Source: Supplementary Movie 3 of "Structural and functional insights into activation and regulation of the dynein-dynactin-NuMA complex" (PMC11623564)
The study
The authors use purified proteins, cryo-electron microscopy and live cell imaging to study how the mitotic protein NuMA works with the microtubule motor dynein and how this is regulated.

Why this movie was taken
It tests NuMA constructs in interphase human RPE1 cells. Grey is PEX3-mEmerald-FKBP, a peroxisome marker. NuMA constructs carry HaloTag-FRB; rapamycin, added at 0:00, links FRB to FKBP and so recruits NuMA to peroxisomes. NuMA and SiR-tubulin are not shown. Seven labelled panels, one field each. Top: Control (wild-type RPE1), NuMA(1-705) (N-terminal part), NuMA(1-705)-SpM (mutated in a predicted dynactin-binding Spindly motif), NuMA-Bonsai (central coiled coil removed). Bottom: NuMA-FL (full length), and full length with T2055D or S1969D, phosphomimetic changes at CDK1 and Aurora A sites; the eighth position is empty. Marker levels vary between cells because of transfection. Spinning disk confocal, one frame per 30 s, clock in min:s from -01:30 to 48:30; the T2055D panel is blank by the last frame. Scale bar 5 µm.

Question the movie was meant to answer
Does recruiting each NuMA construct to peroxisomes change where they are or how they move, and do the constructs differ?

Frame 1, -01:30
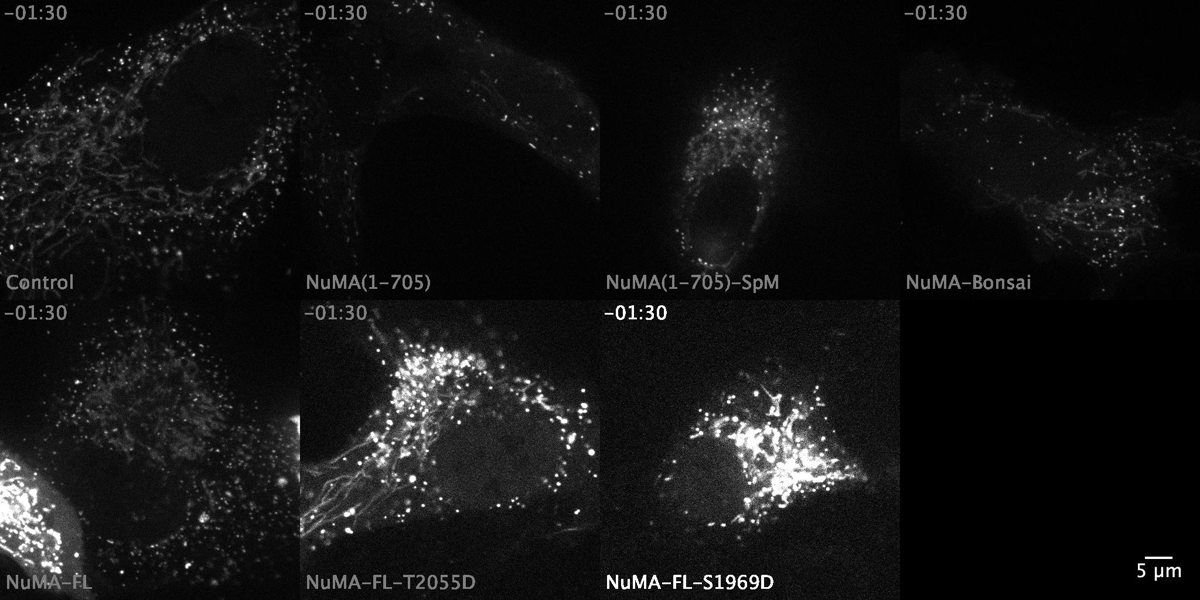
Peroxisomes are small, membrane-bound metabolic organelles that in mammalian cells mostly jiggle in place; in one tracking study only about 5% in control cells moved fast enough to be on microtubules (PMC5888202). In interphase RPE1 cells, microtubule minus ends typically gather at a centrosome near the nucleus, so dynein would carry cargo inward. Dynein needs dynactin and an activating adaptor to move processively, and NuMA, normally nuclear until mitosis, is a candidate. Rapamycin will bind NuMA-FRB to PEX3-FKBP on the peroxisome membrane; a construct that activates dynein should draw peroxisomes into a cluster beside the nucleus.

At this point, 90 s before the drug, PEX3 marks the starting distribution. Peroxisomes are scattered as separate puncta through the control, NuMA(1-705) and full-length cells, sparsely in NuMA(1-705). In Bonsai they are separate too, but about four fifths lie in one end of the cell, away from the other end of the nucleus. They crowd to one side of the nucleus in the SpM, T2055D and S1969D cells, so clustering must be judged against each cell's own baseline. Dim, wavy threads in the control, Bonsai and T2055D cells are probably mitochondria that have taken up excess PEX3, as seen in HeLa cells expressing much PEX3-GFP (PMC4172262), although elongated peroxisomes are possible; they are not the tubulin label, which is not shown. One still frame cannot reveal motility.

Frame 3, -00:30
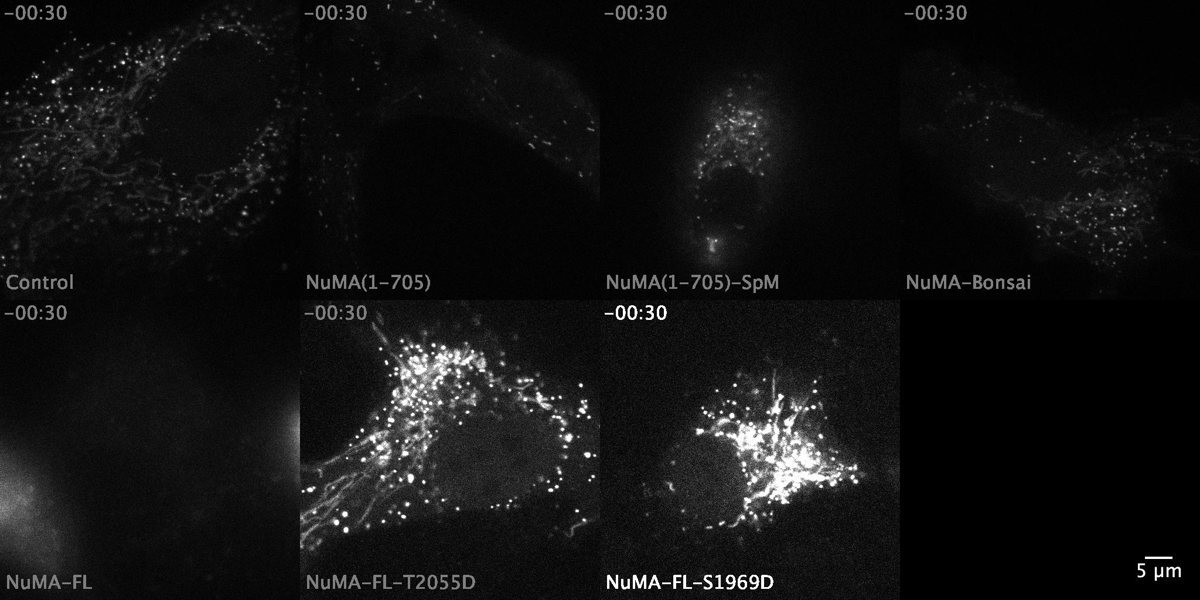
Before rapamycin, the cells hold their peroxisomes in roughly the same arrangement, as expected while FKBP on the membrane and FRB on NuMA remain unlinked. In the T2055D and S1969D cells, PEX3-marked puncta and threads shift locally over this minute, but the crowds beside their nuclei neither tighten nor disperse. Bonsai peroxisomes stay concentrated in the same end of the cell, about 80% of them in every frame, and those in the NuMA(1-705) cells remain sparse and separate. This fits the small, undirected movements typical of most peroxisomes, although sampling every 30 s would miss short microtubule runs.

The full-length cell's peroxisomes have not dispersed or lost PEX3: its puncta and the bright neighbouring cell blur together within a minute, so the focal plane has moved, probably as the dish was handled for drug addition. Smaller focus shifts probably explain the thinner puncta in the control and the newly visible group at the far end of the SpM cell's nucleus, so neither counts as transport.

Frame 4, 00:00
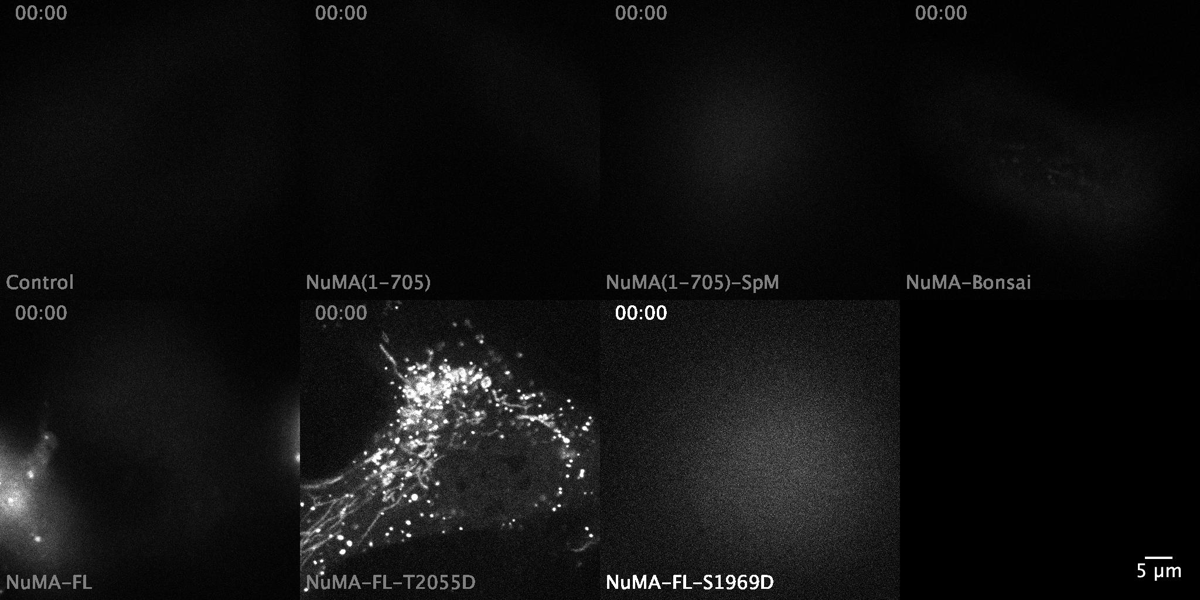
Rapamycin is now being added, and it should begin crossing the plasma membranes and bridging PEX3-FKBP to NuMA-FRB, but no peroxisome response can be read yet. The control, NuMA(1-705), SpM and S1969D cells lose their peroxisomes to uniform haze within 30 s. The control has no NuMA construct to recruit, so this is defocus from adding the drug, not dispersal or loss of PEX3. Bonsai is mostly defocused too, with only a few faint puncta left. In the full-length panel the neighbouring cell partly sharpens while the central cell stays blurred, which supports the earlier reading of a focus shift.

Only the T2055D cell stays sharp. Its peroxisomes still crowd on one side of the nucleus, with separate puncta around the rest of the nucleus and threads running into the cell's extension. Individual puncta and threads differ, probably from small movements plus a slight focus change, but there is no net inward shift. This cell therefore offers a usable time-zero baseline.

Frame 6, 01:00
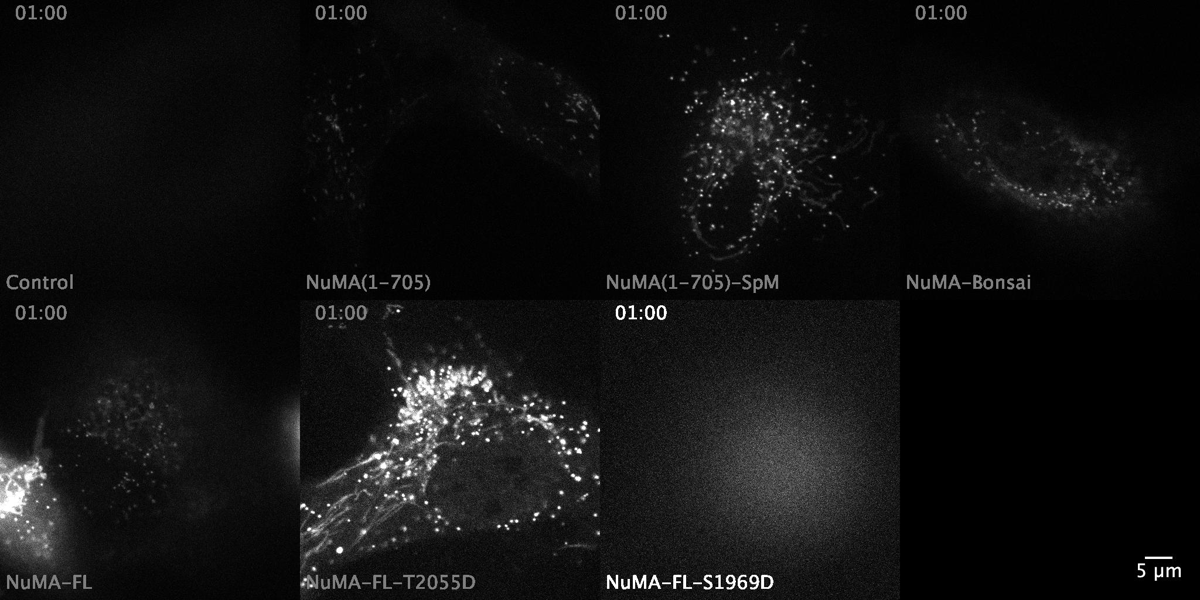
NuMA(1-705) peroxisomes are already beginning to gather one minute after rapamycin, the earliest sign of dynein activation. As focus returns, elongated peroxisomes in both cells point toward, and bunch around, a single site beside each nucleus, whereas before the drug they were scattered; many still lie outside. In other cells rapamycin reroutes FRB- or FKBP-tagged proteins within seconds (PMC2845799), so a response this early is plausible, although NuMA recruitment is not shown and a changed focal plane could contribute.

Bonsai peroxisomes come back into view lining one long edge of the nucleus. This focal plane is higher than before the drug, with the nuclear outline clear and the cell's outer parts blurred, so the change cannot yet be called transport. Full-length puncta are still hazy and show no focus of convergence. The SpM cell keeps its pre-drug crowd beside the nucleus, with puncta and threads extending outward. The control and S1969D cells remain defocused.

The T2055D crowd keeps its width, and many puncta still surround the nucleus, so this construct shows no inward movement.

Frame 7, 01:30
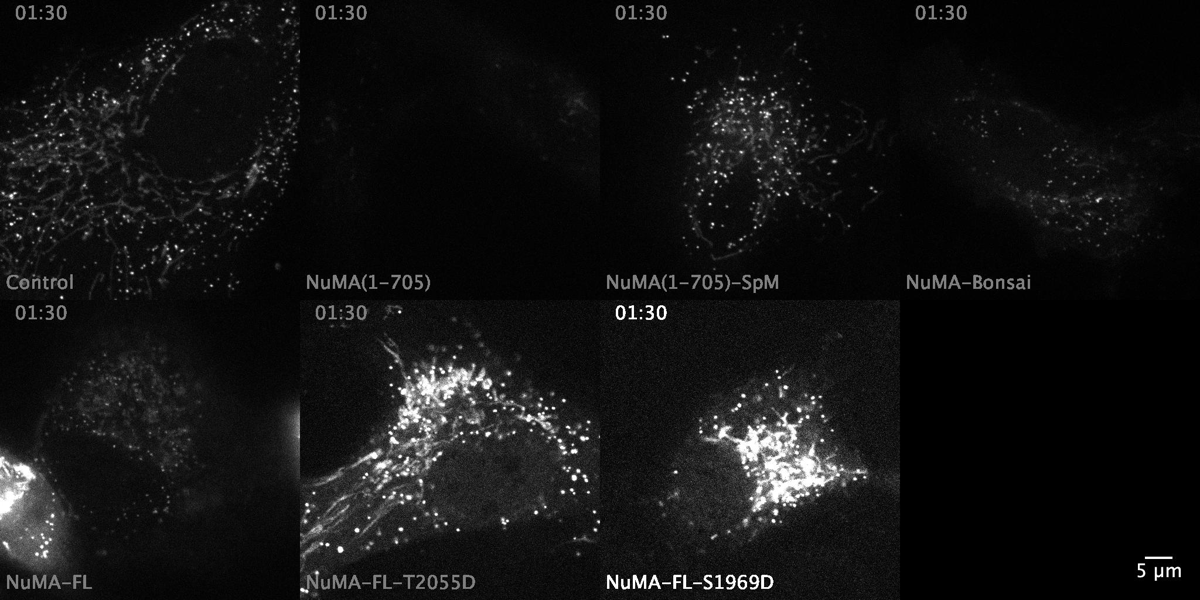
NuMA(1-705) peroxisomes still appear bunched 90 s after rapamycin. Both cells are losing focus, but a hazy concentration remains at the same site beside each nucleus where peroxisomes were converging 30 s earlier. That persistence fits dynein having begun to bring them together, though the blur hides how many have arrived.

The control and S1969D cells return to focus, confirming that their haze was optical and that the peroxisomes had kept their PEX3. Control peroxisomes remain scattered around the nucleus and among the probable mitochondrial threads, so rapamycin alone has not gathered them. The S1969D cell has a dense crowd of puncta and branched threads beside its nucleus, but it was crowded there before the drug, so this is not evidence of activation.

T2055D peroxisomes have not compacted and many still ring the nucleus. The SpM crowd also persists, with only small local shifts. Full-length puncta are more numerous beside the nucleus, probably from focus drift. Bonsai peroxisomes lie mostly in the end of the cell where they started, so no clear transport has occurred there yet.

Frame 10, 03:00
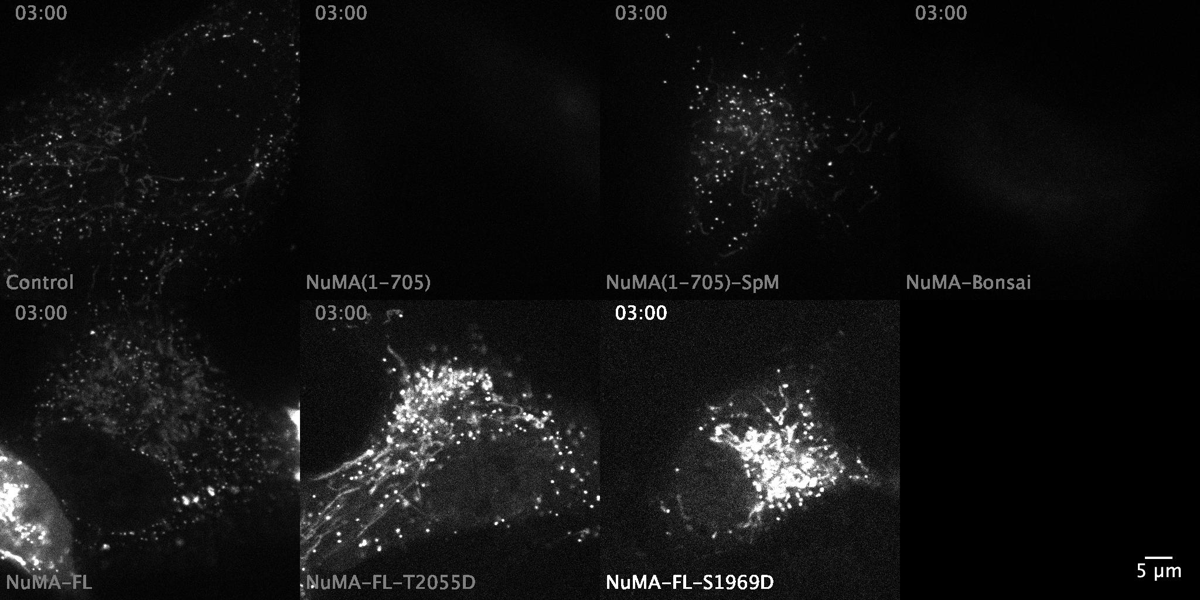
NuMA(1-705) cells are too blurred for single peroxisomes to be seen, but one keeps a hazy glow at the site where its peroxisomes had begun to gather, so the early concentration has probably persisted. The other constructs that can be read have not built a new cluster by three minutes.

The full-length cell shows more peroxisomes, reaching farther from its nucleus, but this is probably not outward movement: its neighbours sharpen or change over the same 90 s, as expected if the focal plane is moving. The bright bodies beside its nucleus begin as faint blurs and sharpen in place, so they are probably clumped peroxisomes or other vesicles entering focus rather than a cluster newly built by dynein.

Control peroxisomes stay scattered; puncta now overlie the nuclear area as threads fade, which also fits a focus shift. The SpM, T2055D and S1969D cells keep their pre-existing crowds, with local rearrangement of puncta and threads but no sustained tightening. T2055D peroxisomes still surround the nucleus. Bonsai fades progressively into haze and cannot be judged.

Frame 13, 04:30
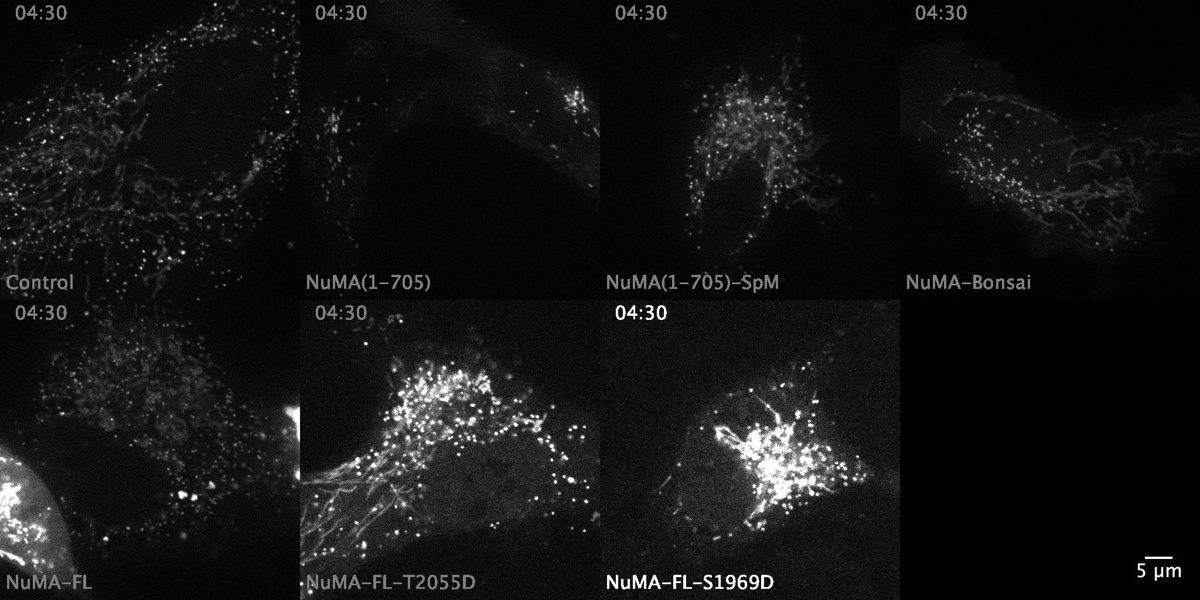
NuMA(1-705) peroxisomes have been drawn together by what is probably active dynein. As the field refocuses at 03:30, one cell shows a star-shaped group of about 10 µm² with rod-like peroxisomes pointing into it, and its neighbour holds a looser group beside its nucleus. Both sit where convergence began at 01:00. About 20 puncta remain outside the denser group and more in the neighbour, so collection is incomplete. The radial alignment is what cargo arriving along microtubules that meet at a centrosome would give, though tubulin is not shown.

Bonsai peroxisomes have also travelled. Before the drug about 80% lay in one end of the cell; now only about a third do, and most line the nucleus toward the opposite end, a mean shift of roughly 12 µm. The probable mitochondrial threads in the vacated region stay extended and in focus, so the focal plane does not explain the loss. This is fast, selective transport, although the move itself happened while the cell was blurred and the puncta have not packed into a knot.

Control peroxisomes stay scattered. The SpM, T2055D and S1969D crowds rearrange locally without sustained compaction, and full-length peroxisomes remain dispersed.

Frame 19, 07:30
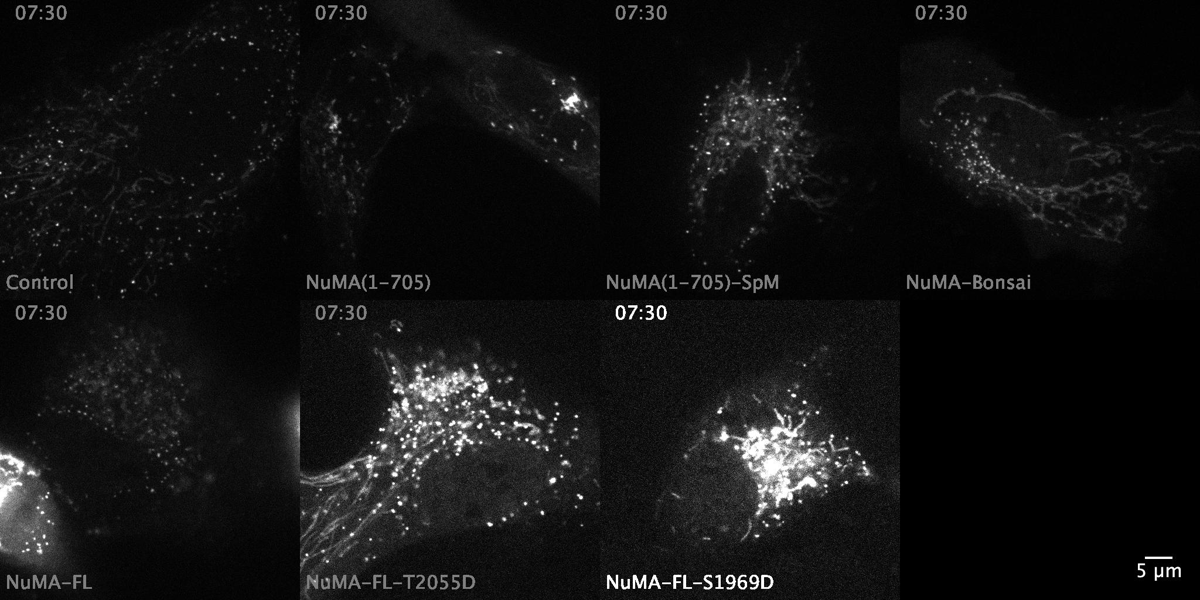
NuMA(1-705) continues to pull peroxisomes inward, now in view. In one cell the star-shaped group brightens and packs into a dense centre with short arms, and the neighbour's loose group condenses into a small patch that is brightest around 06:00 to 07:00. The probable mitochondrial threads, which become clearer as focus shifts, stay extended, arguing against collapse of the whole cytoplasm. The knots probably mark the centrosomes, where minus ends converge, but tubulin is not shown.

Bonsai peroxisomes keep their new position. Puncta that had overlain the end of the nucleus draw into a band along its edge, and those left in the cell's original end dwindle a little more, but the band does not become a knot. Delivery has therefore outpaced packing in this cell.

SpM peroxisomes show no comparable compaction, as expected if NuMA needs its Spindly motif to engage dynactin; the same mutation abolishes dynein recruitment by NuMA(1-705) at the mitotic cortex (PMC6037482). The control stays scattered. Full-length peroxisomes seem to occupy less area, but their outer puncta and the neighbouring cell blur together, indicating focal drift. T2055D puncta begin to line the nucleus-facing edge of their crowd, and a brighter centre appears in the S1969D crowd, but neither is yet more concentrated overall.

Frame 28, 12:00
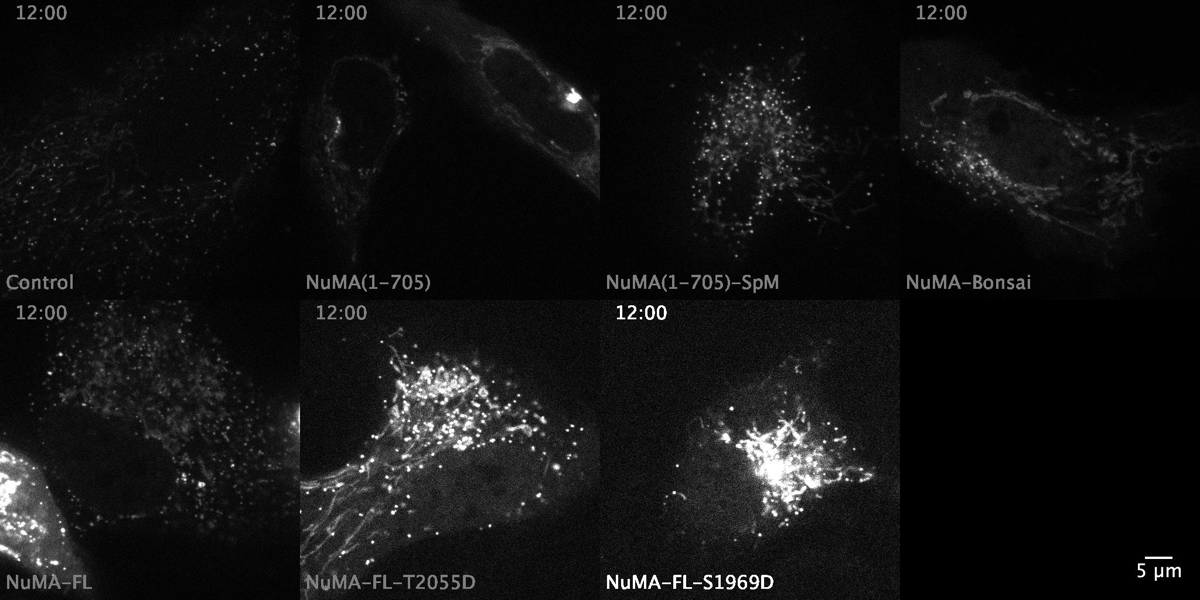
NuMA(1-705) peroxisomes nearly finish gathering, as expected if this fragment keeps dynein active and cargo accumulates at microtubule minus ends. The star-shaped knot loses its arms and rounds up into one dense, bright spot of about 12 µm² beside the nucleus, with few separate puncta outside it; the neighbour's group narrows to a short patch against its nucleus and dims by 12:00. Focus has risen toward the middle of both nuclei, so some low-lying puncta may be missed. The probable mitochondrial threads still surround the nuclei, so the movement remains selective for peroxisomes.

Bonsai peroxisomes stay in the loose band they reached earlier, along one side and end of the nucleus, without a comparable knot. SpM peroxisomes remain separate and widely spread.

The T2055D cell starts a new structure: puncta at the nucleus-facing edge of its crowd bunch from about 09:30 and form a small clump by 12:00, while those around the far side of the nucleus become fewer. This is early evidence of selective gathering. S1969D gains a denser core beside its nucleus within the old crowd, less certain because it began so crowded.

The full-length cell fades progressively, then refocuses within 30 s to reveal peroxisomes still dispersed, confirming that their apparent shrinkage was focal drift. Full-length NuMA may be autoinhibited or partly held in the nucleus. Control peroxisomes stay scattered.

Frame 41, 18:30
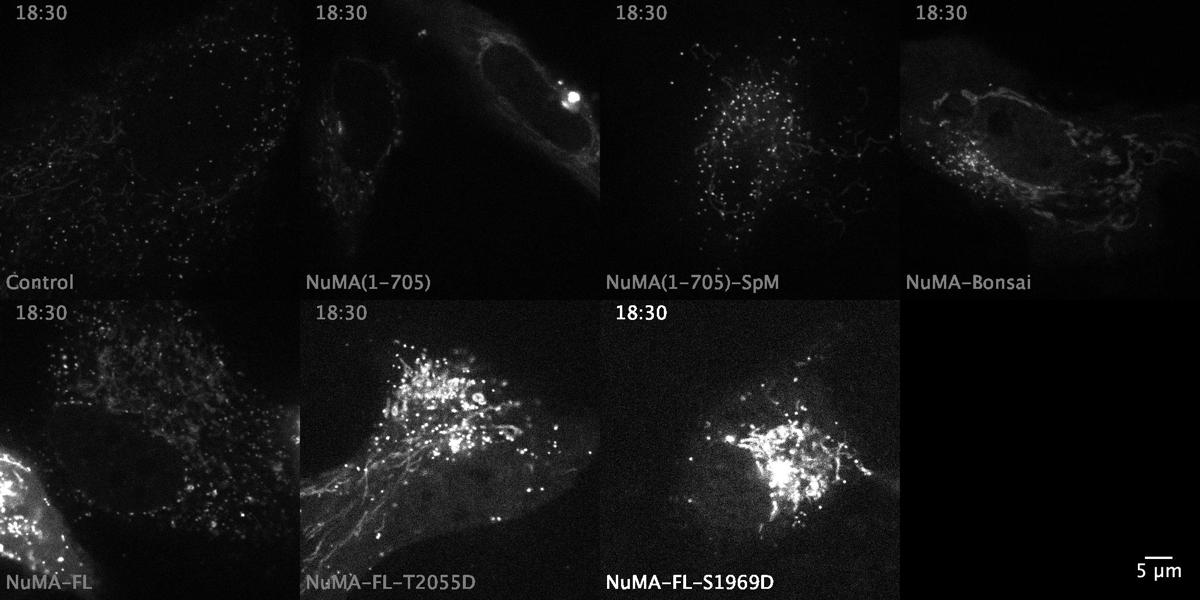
NuMA(1-705) has probably brought its peroxisomes to a steady state. The compact knot beside one nucleus persists for the whole 6.5 min with little further growth, as expected once dynein has delivered nearly all the cargo to a minus-end focus and continues to hold it there. Small satellite puncta beside the knot could be late arrivals or parts of it entering focus. The neighbour's patch looks dimmer and looser, so retention there is less certain.

T2055D peroxisomes now gather visibly. The small clump at the nucleus-facing edge of the crowd becomes distinct by about 14:00 and holds its place, brightening even as the cell as a whole dims. Puncta around the far side of the nucleus drop by about a third and those in the extension also fall. The dimming threads there leave some room for focus drift, but drift would not build a clump. Slow, partial dynein transport is the better reading.

S1969D keeps its core at one place against the nucleus while the rest of the crowd separates from it into smaller clumps and strands, consistent with partial gathering.

Bonsai's one-sided band begins to concentrate, with more puncta near one point at the nuclear edge, though it still forms no knot. SpM and full-length peroxisomes stay dispersed, as in the control, so neither shows effective inward transport.

